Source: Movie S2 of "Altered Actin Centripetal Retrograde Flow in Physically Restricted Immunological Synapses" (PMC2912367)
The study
The authors place live Jurkat T cells on a glass-supported lipid bilayer that replaces the antigen-presenting cell. The bilayer carries mobile anti-CD3ε antibody, which binds and triggers the TCR. In some experiments, thin chromium lines on the glass act as barriers in the bilayer. They track TCR clusters and actin in the contact area (the synapse).

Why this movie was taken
To follow both labels together in a small region, at the lamella in the matching figure. Two grey panels are shown side by side, without labels. From their appearance, the left is probably EGFP-actin (sparse labelling gives speckles) and the right TCR clusters, seen through Texas Red streptavidin linked to the anti-CD3ε. The thin green line on the right appears to be a particle-tracking path. Spinning-disk confocal, 37 °C, 1 frame per second, 37 frames, no clock. The caption gives a 1 µm scale bar, but none is evident in the frames seen. Whether barriers lie in this field is not stated.

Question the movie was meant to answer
How do a TCR cluster and the actin speckles around it each move over time, and how do their motions compare?

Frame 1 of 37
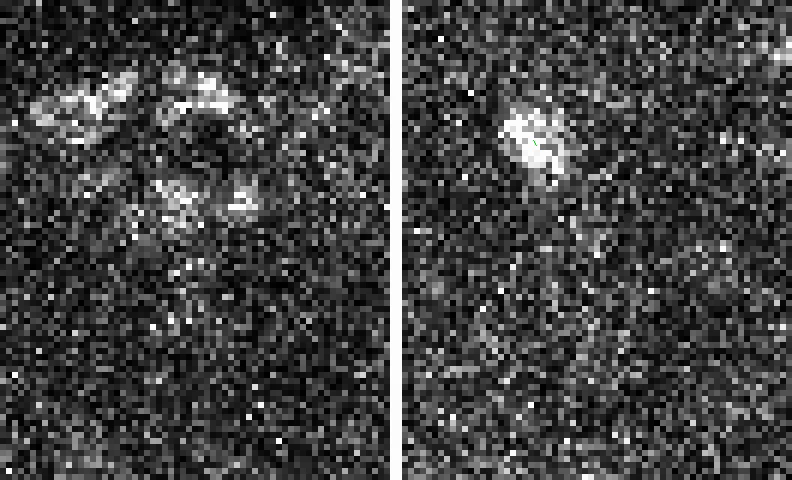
A Jurkat T cell is pressing its actin-rich margin against a lipid bilayer that stands in for the antigen-presenting cell. Mobile anti-CD3ε in the bilayer binds TCRs and gathers them into signalling microclusters. In T cells generally, actin polymerises at the edge and, helped by myosin II contraction, the cortical network flows toward the synapse centre, slowing on the way (PMC4956410). Clusters travel inward with it, and earlier work describes the link as frictional, a slipping one, rather than rigid (PMC5560663). Because only some of the actin is probably labelled, each speckle marks a piece of network: its movement reports flow, while its appearance or fading can report assembly or disassembly. The experiment tests whether cluster and speckles move at the same speed and in the same direction.

At the start, one compact TCR cluster has already formed, standing well above a weak, noisy background, about one cluster length inside the line where actin stops, which is probably the cell edge. The bilayer signal shows no dark stripe such as a chromium line would leave, so no barrier crosses this field. Actin is uneven, with several dense patches around darker gaps. If the panels are aligned, the cluster lies between patches rather than on one, so it probably contacts thinner or less labelled network. One frame cannot reveal flow, its direction or coupling.

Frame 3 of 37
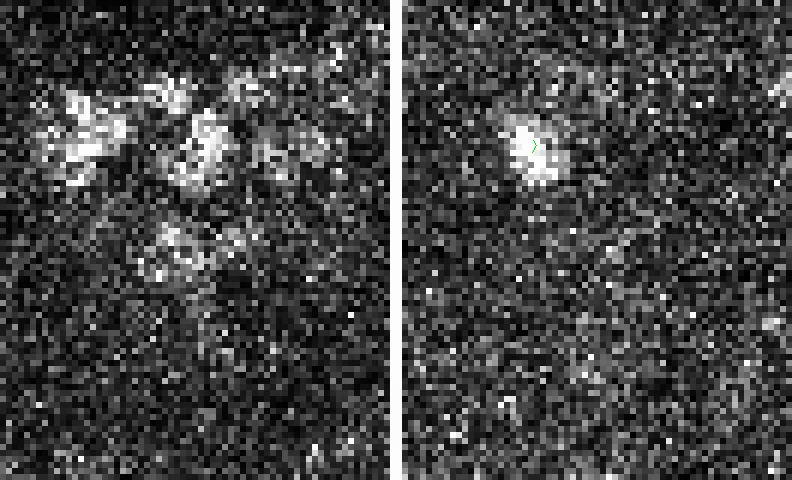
The actin network is flowing through the lamella while the TCR cluster barely moves. Over about two seconds, the large patches on either side of the cluster and the one ahead of it all shift the same way, by roughly two-thirds of a cluster length, whereas the cluster's track is a short kink, small enough to be localisation error. Shared motion of separate patches favours bulk transport over local assembly and disassembly. Fresh patches appear behind them, at the border where the actin stops, and move the same way, so new network is probably assembling at the cell edge and flowing toward the synapse centre.

The cluster therefore cannot be rigidly fixed to this moving actin. If the panels are aligned, dense network passes mainly beside it rather than over it, so weak or slipping attachment is likely; drag from the bilayer could also hold it back. Two seconds is too short to choose.

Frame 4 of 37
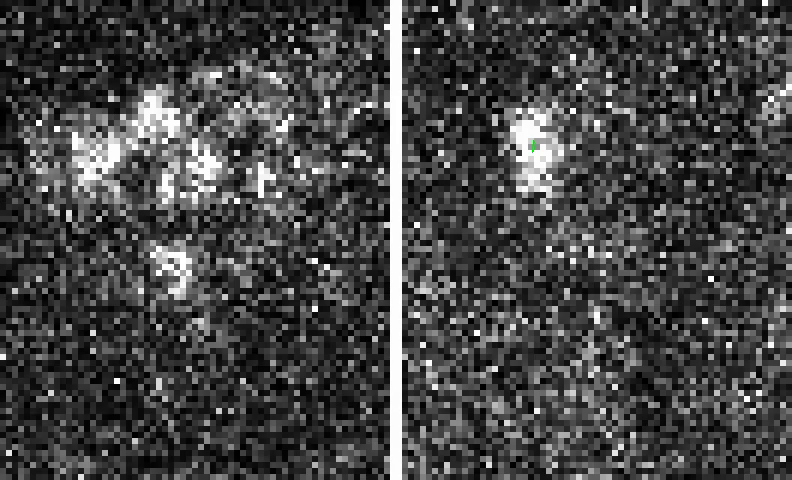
The actin network keeps flowing inward past a nearly stationary TCR cluster. In one more second, the patches beside, behind and ahead of the cluster again step the same way, by roughly 0.4 of a cluster length, while the cluster's track only retraces its small kink. This persistence strengthens the case for bulk flow with weak or slipping coupling, although bilayer drag could still be holding the cluster back.

The network also changes as it travels. The patch behind the cluster brightens as it approaches, the one beside it breaks into smaller pieces, and the one ahead shrinks to a compact remnant. Local assembly and disassembly probably accompany transport, but noise and slight focus changes could contribute over one second.

If the panels are aligned, dense actin has now reached the cluster: the patch behind overlaps its rear corner and another touches its flank, while its front still lies in a gap. Whether it moves now that this actin has arrived will be a better test of coupling.

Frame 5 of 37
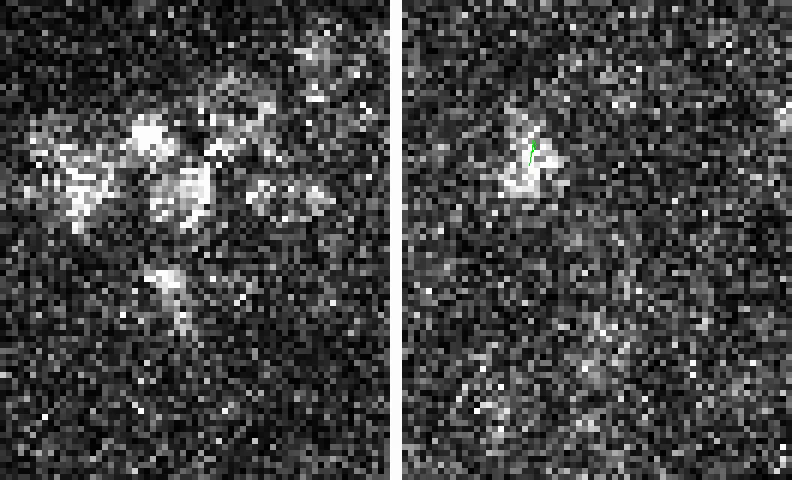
The TCR cluster now makes its first clear step, in the same direction as the actin flow. In one second its track lengthens inward by roughly a quarter of the cluster's length, while the actin patches behind and on both sides advance by about 0.4. The cluster is thus pulled along but already lags. This favours an intermittent or slipping link, in which adaptor contacts transmit only part of the network's motion. However, the cluster also dims at its rear and stays brightest at its front, so some of the step could be TCR redistribution or localisation noise.

If the panels are aligned, dense actin overlaps the cluster's rear as it starts to move, which fits stronger coupling once more network is in reach, though timing alone does not prove a pull. Fresh actin also appears farther back, consistent with supply from the cell edge. The patch that seemed to break up beside the cluster is more continuous again, so that breakup was probably noise, not disassembly.

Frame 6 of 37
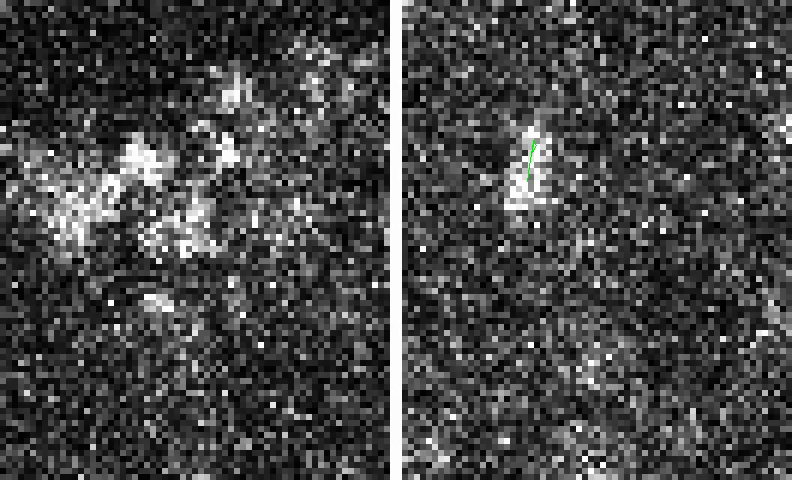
The TCR cluster keeps moving with the actin flow but lags behind it. Its track lengthens inward by roughly a quarter of the cluster's length, while the actin patches beside, behind and ahead advance by about 0.4. Two consecutive steps in the same direction make localisation noise a poorer explanation and favour frictional coupling, with adaptor contacts probably forming and breaking as the network slides by. The cluster also becomes its longest and narrowest so far along the flow: its front has advanced while signal trails at its rear, so stretching or redistribution may contribute.

If the panels are aligned, the dense patch behind now overlaps more of the cluster's rear. This coincides with the movement, consistent with more linkable actin, but does not prove that it pulls.

The patch ahead dims and shortens while advancing, and one farther to the side becomes diffuse, suggesting network loss or thinning, although noise or focus could contribute.

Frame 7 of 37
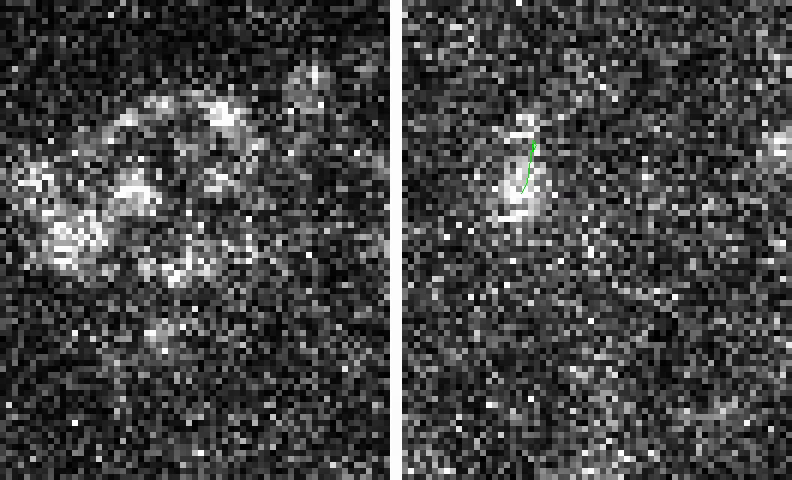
The actin network now overtakes the TCR cluster. Patches beside, behind and ahead of the cluster all advance inward by roughly a third to nearly half a cluster length in one second, while the cluster's track grows by only about a sixth. If the panels are aligned, the dense patch that had reached the cluster's rear now lies over much of its body, yet the cluster has not sped up. This weakens my suggestion that more linkable actin would pull harder, and favours a slipping, frictional link; bilayer drag may add to the lag.

At the cluster's rear, a small TCR spot now looks separated from the main body, perhaps receptors left behind as the cluster stretches, though noise could produce the gap.

Farther back, a thin arc of actin appears where little was visible a second ago. With no clear patch upstream to supply most of it, local polymerisation is likely, although a focus change remains possible.

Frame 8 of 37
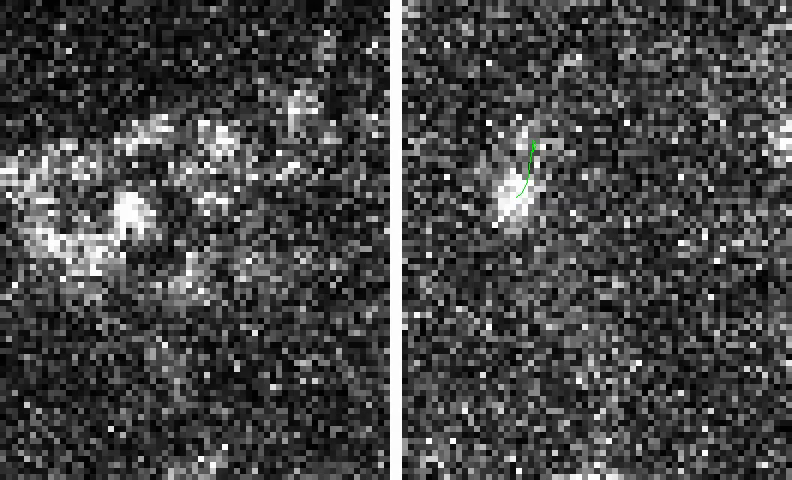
The TCR cluster slows while the actin network keeps flowing past it. Patches beside and behind the cluster advance inward by about a third to nearly half a cluster length, but the cluster's track gains only about a tenth and bends sideways. If the panels are aligned, the dense patch over the cluster now extends along its front and one flank, and has become brighter and more compact, yet the cluster still doesn't keep pace. This again fits slipping adaptor contacts. The sideways turn could reflect uneven pulling, but so small a step could equally be a shift in the cluster's centre as its signal changes.

The TCR signal is now concentrated at the cluster's front, and the rear spot no longer stands apart, so my suggestion that receptors were left behind is weaker.

The new actin arc persists and moves inward with its neighbours, supporting real network assembly farther back. The patch ahead dims as it advances, consistent with continuing filament loss or thinning.

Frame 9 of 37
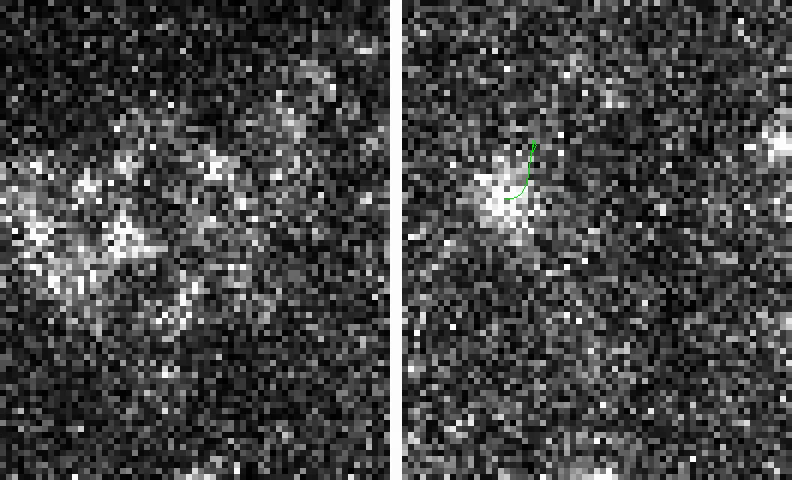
The TCR cluster turns sideways while the actin network continues inward. Its track gains roughly a fifth of a cluster length, almost all lateral, whereas actin patches around it advance inward by about a third to 0.4 and drift by about 0.1 to the same side. If the panels are aligned, the dense patch that reached the cluster's rear a few seconds ago has now slid past its body to the front corner. The network is therefore overtaking the cluster, strong support for a slipping link.

A second sideways step makes a real turn more likely. Since the cluster began to move, it and the network have each drifted about 0.4 of a cluster length to that side, so slanting flow could account for the total drift; the cluster simply makes less inward progress. The abruptness of this step is not explained by flow alone: the passing dense patch may be nudging the cluster aside, or spreading of the TCR signal to that side may have shifted the tracked centre.

The overtaking patch dims and the arc behind shrinks to a fragment. Filament loss is possible, but noise or focus could contribute, as the cluster also looks more diffuse.

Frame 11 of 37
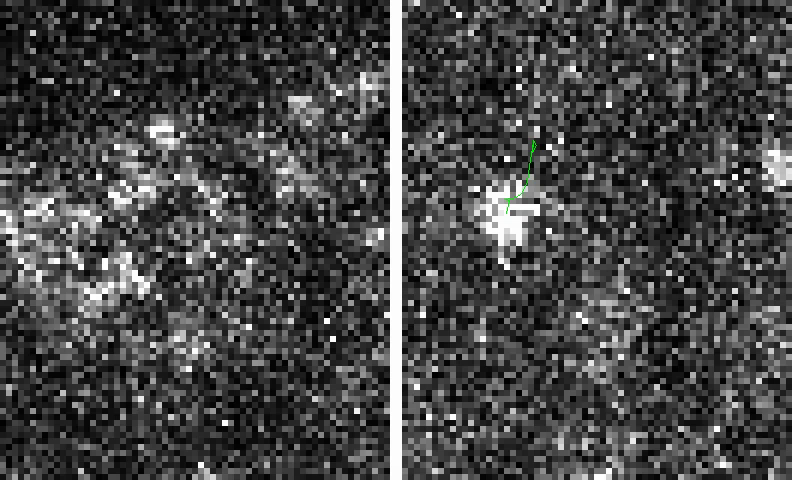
The actin flow slows and swings round, and the TCR cluster pauses, then resumes inward motion. Over these two seconds the network's inward speed falls from about 0.4 to nearly 0.2 of a cluster length per second, and its sideways drift, until now toward the side to which the cluster turned, fades and begins to reverse. The cluster's track gains almost nothing in the first second and about a fifth of a cluster length in the next, roughly half the distance covered by the actin. The cluster's sideways motion stops as the flow swings, which is what a cluster dragged by slipping adaptor contacts should do. The overtaking patch clears it at the same time, so a local nudge from that patch also remains possible.

If the panels are aligned, that patch is now ahead of the cluster, which sits in a gap with other patches at its rear and flank. The cluster is compact and bright again, so the spreading I noted earlier was probably focus or noise, not lasting redistribution.

A brighter actin patch emerges near the cell edge, probably new assembly, while the patch farther ahead becomes diffuse, consistent with filament loss.

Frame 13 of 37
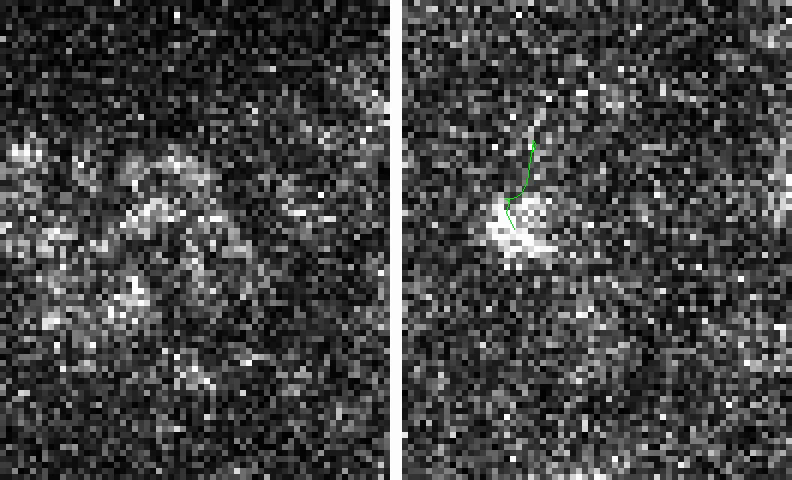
The TCR cluster is now being carried inward more steadily, but it still lags behind the actin network. Its track gains roughly a quarter of a cluster length over two seconds, split almost evenly, while the surrounding patches advance by about 0.4 to 0.6. The patch that overtook it shows the smaller gain and stays ahead.

The network now drifts to the side opposite its earlier lean, and the cluster's path bends back with it, both by about 0.2 of a cluster length. The cluster is therefore following the local flow direction through slipping contacts. If the panels are aligned, another patch now overlaps its rear flank, so fresh adaptor contacts there are probably contributing, although pull from sparser actin is equally possible. The TCR signal first stretches forward, then spreads along its front, which may be deformation or noise.

The bright upstream patch persists, moves inward and broadens into an arc, supporting real network rather than a focus flicker; further assembly may be widening it. The cell edge has meanwhile withdrawn by about one cluster length since the start, so the margin has been retracting while its actin flows inward.

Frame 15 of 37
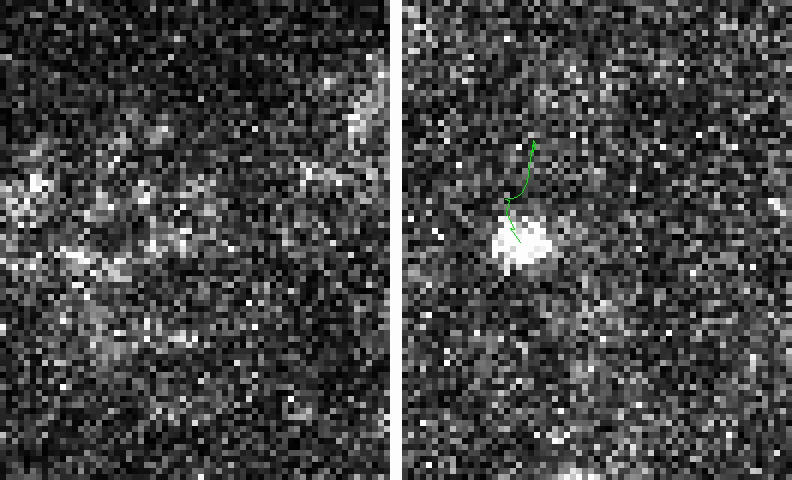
The TCR cluster stalls for about a second, then takes another inward step, while the actin network keeps moving past it. The cluster's track gains almost nothing at first, then about a quarter of a cluster length. Over the same two seconds, the patch beside the cluster and the arc behind it advance by roughly 0.4 to 0.5, so the cluster covers only about half the actin's distance. This again fits adaptor contacts that slip and re-form. The stall coincides with a dim, spread TCR signal and the step with a compact, bright one, so noise or focus may exaggerate the start-and-stop pattern, though not the overall lag.

If the panels are aligned, the cluster ends in a gap bordered by dense actin ahead and on one flank, so contacts at its edges or with sparse actin probably carry it.

The upstream arc breaks into fainter pieces and the patch ahead becomes diffuse, consistent with filament loss or dispersal. Small patches appear behind them, so new assembly probably continues toward the cell edge.

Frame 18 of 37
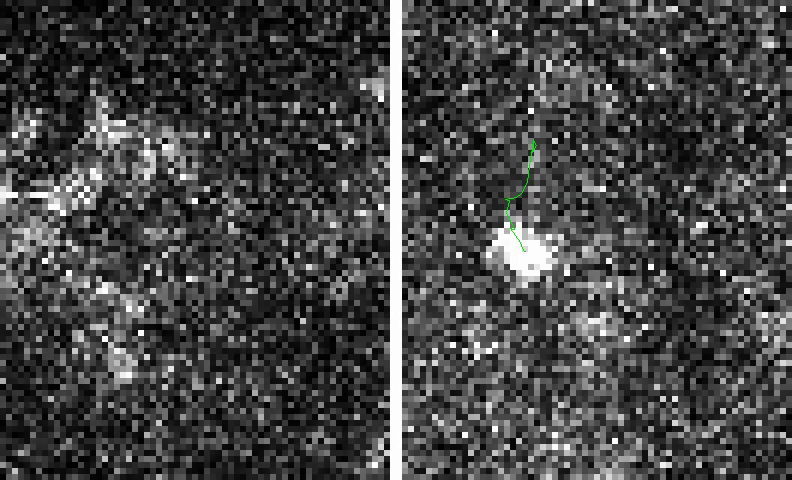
The cell edge begins to advance again while the actin flow behind it slows, and the TCR cluster only creeps. Over three seconds, the cluster's track gains only about a sixth of a cluster length inward. The network advances by about half a length, now at about 0.2 per second compared with 0.4 at the start, so the cluster covers about a quarter to a third of the actin's distance, again consistent with adaptor contacts that slip and only intermittently transmit force. The network also slides sideways by about 0.4 of a cluster length, which the cluster hardly follows.

Within the first second a denser actin arc appears at the margin, in a strip that was dark before, then persists and moves inward. Actin there has therefore pushed the edge outward by roughly a third of a cluster length. Patches already nearby could have supplied part of the arc, but polymerisation at the edge probably adds filaments. The patches ahead remain broken, and one far to the side moves inward, then fades, consistent with filament loss or dispersal.

If the panels are aligned, the cluster lies in a gap between the new arc and the patches ahead. The arc's arrival will retest whether denser actin improves coupling; the earlier passing patch did not hold it in step.

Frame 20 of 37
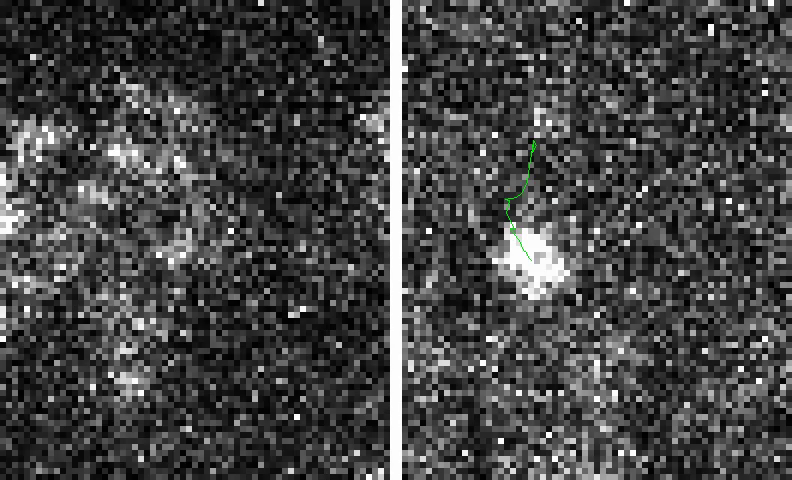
The actin network keeps sliding inward past the TCR cluster, which follows more slowly. Over two seconds, the cluster's track gains about a sixth of a cluster length inward, mostly in the first second, while dense patches advance by roughly 0.3 to 0.4, so the cluster again covers around half the actin's distance. The network also drifts sideways by about a quarter of a cluster length and the cluster by about half of that, to the same side. This continued lag fits slipping adaptor contacts, with the flow setting the cluster's direction as well as dragging it inward.

The arc has drawn closer but hasn't reached the cluster, so the test of whether denser actin improves coupling is still pending. If the panels are aligned, a new actin patch appears at the flank toward which the cluster drifts, where only faint signal was present before. Local polymerisation, which TCR signalling can promote in T cells, is possible; a pull from this patch isn't needed, because the whole network moves that way.

Farther back, a faint new band forms behind the arc as the cell edge creeps outward, probably fresh network assembling there.

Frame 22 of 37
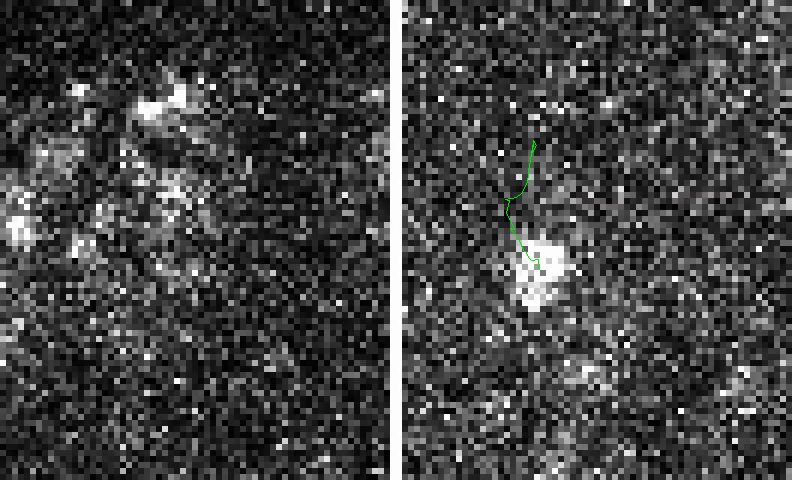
The TCR cluster takes two small steps, first sideways and then inward, each roughly a tenth of a cluster length, while the actin network keeps outpacing it. The network advances by about a third of a cluster length over the same two seconds and drifts sideways by a quarter, so the cluster covers a little under half of each. This suggests that slipping contacts transmit part of the local flow in both directions, though steps this small could include localisation error. The flow itself is now at its slowest, well under half its opening speed.

If the panels are aligned, the arc is nearing the cluster's rear flank without clearly overlapping it, so the denser-actin test is still pending. The recent flank patch has largely dimmed, making it an unlikely source of sustained sideways pull.

Behind the arc, the faint band brightens into a dense, two-lobed patch and moves inward, probably reflecting assembly or compaction of filaments at the advancing cell edge.

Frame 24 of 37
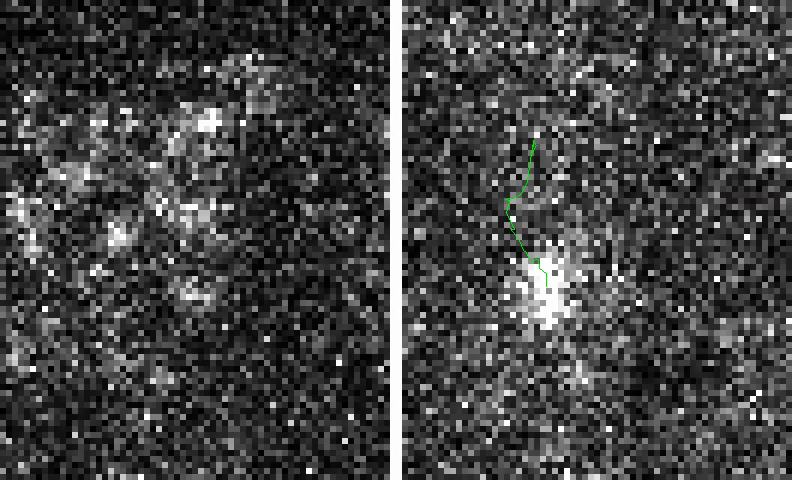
The TCR cluster speeds up slightly but still trails the actin network. Its track gains about a quarter of a cluster length inward over two seconds, first diagonally and then almost straight inward, while the actin patches upstream advance by roughly 0.3 to 0.4. The slipping contacts may therefore be transmitting more of the flow for now, although the gap is close to measurement error.

Upstream actin also moves sideways, by about 0.3 to 0.45, which is more than the cluster does. If the panels are aligned, the arc is being carried past the cluster's flank and may never overlap it, so the denser-actin test may fail to happen.

The actin patch on that flank is bright again and moves inward beside the cluster. If this is the same patch, the dimming I noted was probably noise or focus rather than lasting disassembly, so a sideways pull from it is again possible. The two-lobed upstream patch loses much of one lobe, and a diffuse patch emerges farther toward the probable cell edge, probably new assembly.

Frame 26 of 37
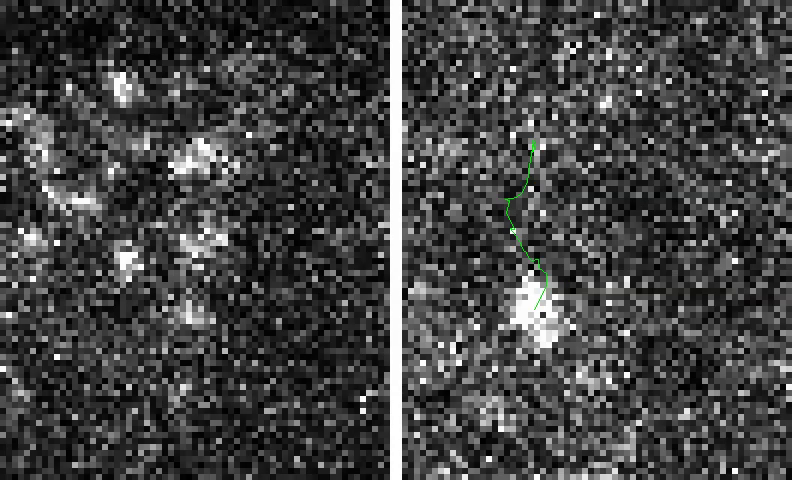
The TCR cluster now nearly keeps pace with the actin network. Over two seconds its track gains about a third of a cluster length inward, while most nearby actin patches advance by roughly 0.25 to 0.4. Slipping contacts may briefly be gripping better, although one patch farther upstream appears to move about half a length.

The cluster also bends back sideways. The patch on its flank drifts slightly the same way, but the patch behind it and the arc still drift the other way, so local flow alone doesn't explain the turn. Because TCR signal brightens at the cluster's rear on that side, redistribution may shift the tracked centre.

If the panels are aligned, the compact patch behind reaches the cluster's rear edge, offering a new denser-actin test now that the arc is passing to the side. Its arrival fits stronger coupling but doesn't prove it.

Farther upstream, a compact patch appears within one second, persists and moves slightly inward, so local polymerisation is likely.

